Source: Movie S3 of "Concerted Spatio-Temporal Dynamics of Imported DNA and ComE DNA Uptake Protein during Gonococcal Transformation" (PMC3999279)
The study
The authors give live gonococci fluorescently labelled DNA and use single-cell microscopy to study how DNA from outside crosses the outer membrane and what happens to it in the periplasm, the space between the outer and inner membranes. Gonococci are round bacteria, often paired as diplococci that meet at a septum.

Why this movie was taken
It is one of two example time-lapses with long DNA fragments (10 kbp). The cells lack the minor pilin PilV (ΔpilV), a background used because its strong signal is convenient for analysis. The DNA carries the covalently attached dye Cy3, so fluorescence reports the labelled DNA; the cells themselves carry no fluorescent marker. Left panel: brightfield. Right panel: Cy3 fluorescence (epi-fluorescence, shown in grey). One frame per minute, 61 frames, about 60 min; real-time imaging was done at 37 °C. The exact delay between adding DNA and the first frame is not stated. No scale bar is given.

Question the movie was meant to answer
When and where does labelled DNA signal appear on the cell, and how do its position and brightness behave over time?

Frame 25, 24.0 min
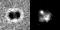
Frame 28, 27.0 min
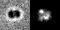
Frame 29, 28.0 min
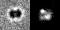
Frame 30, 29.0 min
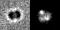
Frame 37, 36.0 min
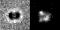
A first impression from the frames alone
One cell holds a compact and a diffuse DNA store for over half an hour without evening out. Seen: a compact Cy3 focus forms on one flank at 22 to 24 min and stays round and in place to 60 min, while the same cell's older store on the opposite flank stays broad and weak. Neither drains into the other. Established: if DNA is bound by ComE in a continuous periplasm around one small coccus, mobile complexes should be able to spread. Inference: the same cell may hold DNA in two physical states, for example a condensed or still-threaded 10 kbp clump against dispersed ComE-bound DNA. Alternatively, the compact focus is an aggregate outside the cell and only the diffuse store is periplasmic. The contrast matters because the two forms are easily pooled as one 'imported DNA' signal.

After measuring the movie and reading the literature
Bright DNA spot and faint patch stay separate
In one bacterium taking up fluorescent DNA, a bright compact spot and a fainter, broader patch on the opposite side stayed apart for over half an hour, which fits the paper's own report that long imported DNA hardly moves; whether the two are physically different was not tested.

First, what could not be tested: no DNase, ComE co-imaging, bleaching recovery or z-stack exists for this cell. Whether its two DNA stores differ physically, or both lie in the periplasm, is therefore unknown. Everything below concerns one coccus, and the only other 10 kbp movie behaves differently.

Gonococci pull DNA through the outer membrane at many sites and hold it in the periplasm. The claim was that one coccus keeps a compact and a diffuse store on opposite flanks for over half an hour.

The picture is largely right. A spot appears on the upper flank of the left coccus at 23-25 min and remains to 60 min. Its width (1.35-1.46 px) is close to that of the movie's first lone spot, and it follows the cell with about 0.2 px scatter. The lower lobe arrived about ten minutes earlier, is broader (1.65-2.1 px) and has a lower peak. Their contrast does not fall.

Several measurements limit this. In frames 44-61, with stable brightfield focus, the spot declines by about 1 unit per minute while the lobe is flat within error; bleaching or turnover would explain that, but was not separated. The lobe may hold as much fluorescence as the spot; the ratio depends on the fit. From 23 to 43 min all regions rise and fall with a focus proxy. Clipped black levels penalise the dim lobe and a few spot pixels saturate. Spot fits cannot tell a smear from several spots.

The simplest explanation, an inference, is one kind of store: unequal, poorly mobile loads imported at different sites, with the lobe made of several loads or partly out of focus. It agrees with the authors' estimate of about 40 kbp per cell and with sharper images of bright and dim spots on one contour. A surface aggregate remains possible.

Among three other DNA movies, S6 and S1 show a compact septal focus beside dim signal, with shorter DNA. S2, also 10 kbp, goes from spot to nearly uniform ring, though saturated and still importing.

The source paper prints this cell in Fig. 8c-d and states that foci in Movies S2 and S3 move little over 60 min. It does not discuss compact versus diffuse stores within a cell, though its quantification notes both distributions. Related work shows ComEA foci with DNA in V. cholerae, shared uptake locations in C. jejuni, and reversible condensation by ComEA in vitro. Interest is low: persistence is already reported, and the added interpretation cannot be decided here.

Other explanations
A. Two physical states, a condensed or still-threaded clump versus dispersed ComE-bound DNA (about 10%). For: the width difference; S6 and S1 show compact and dim signal together; ComEA can condense and decondense DNA in vitro. Against: no test of state; width is confounded with spot number and height; ComE accompanies DNA in bright and dim parts of Fig. 7c; S2 shows no lasting compact focus.
B. Compact focus is an extracellular aggregate (about 10%). For: no DNase in this movie; abrupt onset at frames 24-26. Against, weakly: co-movement and persistence, which firm surface binding would also give; pilT and pilQ mutants hardly gain signal (300 bp live; 3 kbp after DNase), so most cell-associated signal in the paper is imported.
C. Display, saturation, focus or bleed makes the contrast (about 5%). For: clipping and focus-proxy correlation. Against: contrast persists in frames 45-61, unsaturated and with stable brightfield focus.

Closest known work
Nearest: PMC3999279 (source, opened): same cell in Fig. 8c-d, and immobile 10 kbp foci stated. Left as new: only the width and contrast measurements of two stores in 1 coccus after 30 min, which do not establish a new phenomenon.
PMC3879209 (opened at passages, V. cholerae): ComEA-mCherry uniform and mobile by FLIP without DNA, foci with DNA whose size and number depend on DNA length, co-localising with YOYO-DNA. Differs: no two-store comparison in the passages read.
PMC10046745 (opened at passages, C. jejuni): one to four uptake locations per cell, about 30 kb median per location, several molecules in one focus, amount per focus quite stable over time. Differs: other organism, endpoint assay.
PMC13168374 (opened at passages): G. stearothermophilus ComEA reversibly condenses and decondenses DNA by concentration in vitro, with B. subtilis mutants in vivo. Differs: Gram-positive, no imaging of stores in the passages read.
PMC6877725 and PMC8262900: abstracts only.

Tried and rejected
Per-frame contrast normalisation: peaks range 145-255 after frame 1, rejected. Duplicate frames: none. Stage drift making the focus look fixed: rejected by registration to brightfield. Draining of one store into the other: no gain in the lobe, though the focus itself declines significantly. Smear versus several spots by fixed-width fits: undecided. Focus/lobe flux ratio: unstable across windows. Gaussian fits in S2 and S6 mostly failed on ring-shaped or saturated signal, so contour profiles (S2) and ring medians (S6) were used; the S2 result depends on automatic cell centres and saturated pixels. Not possible with these files: DNase, ComE co-imaging, bleaching, z-stack, raw intensities.

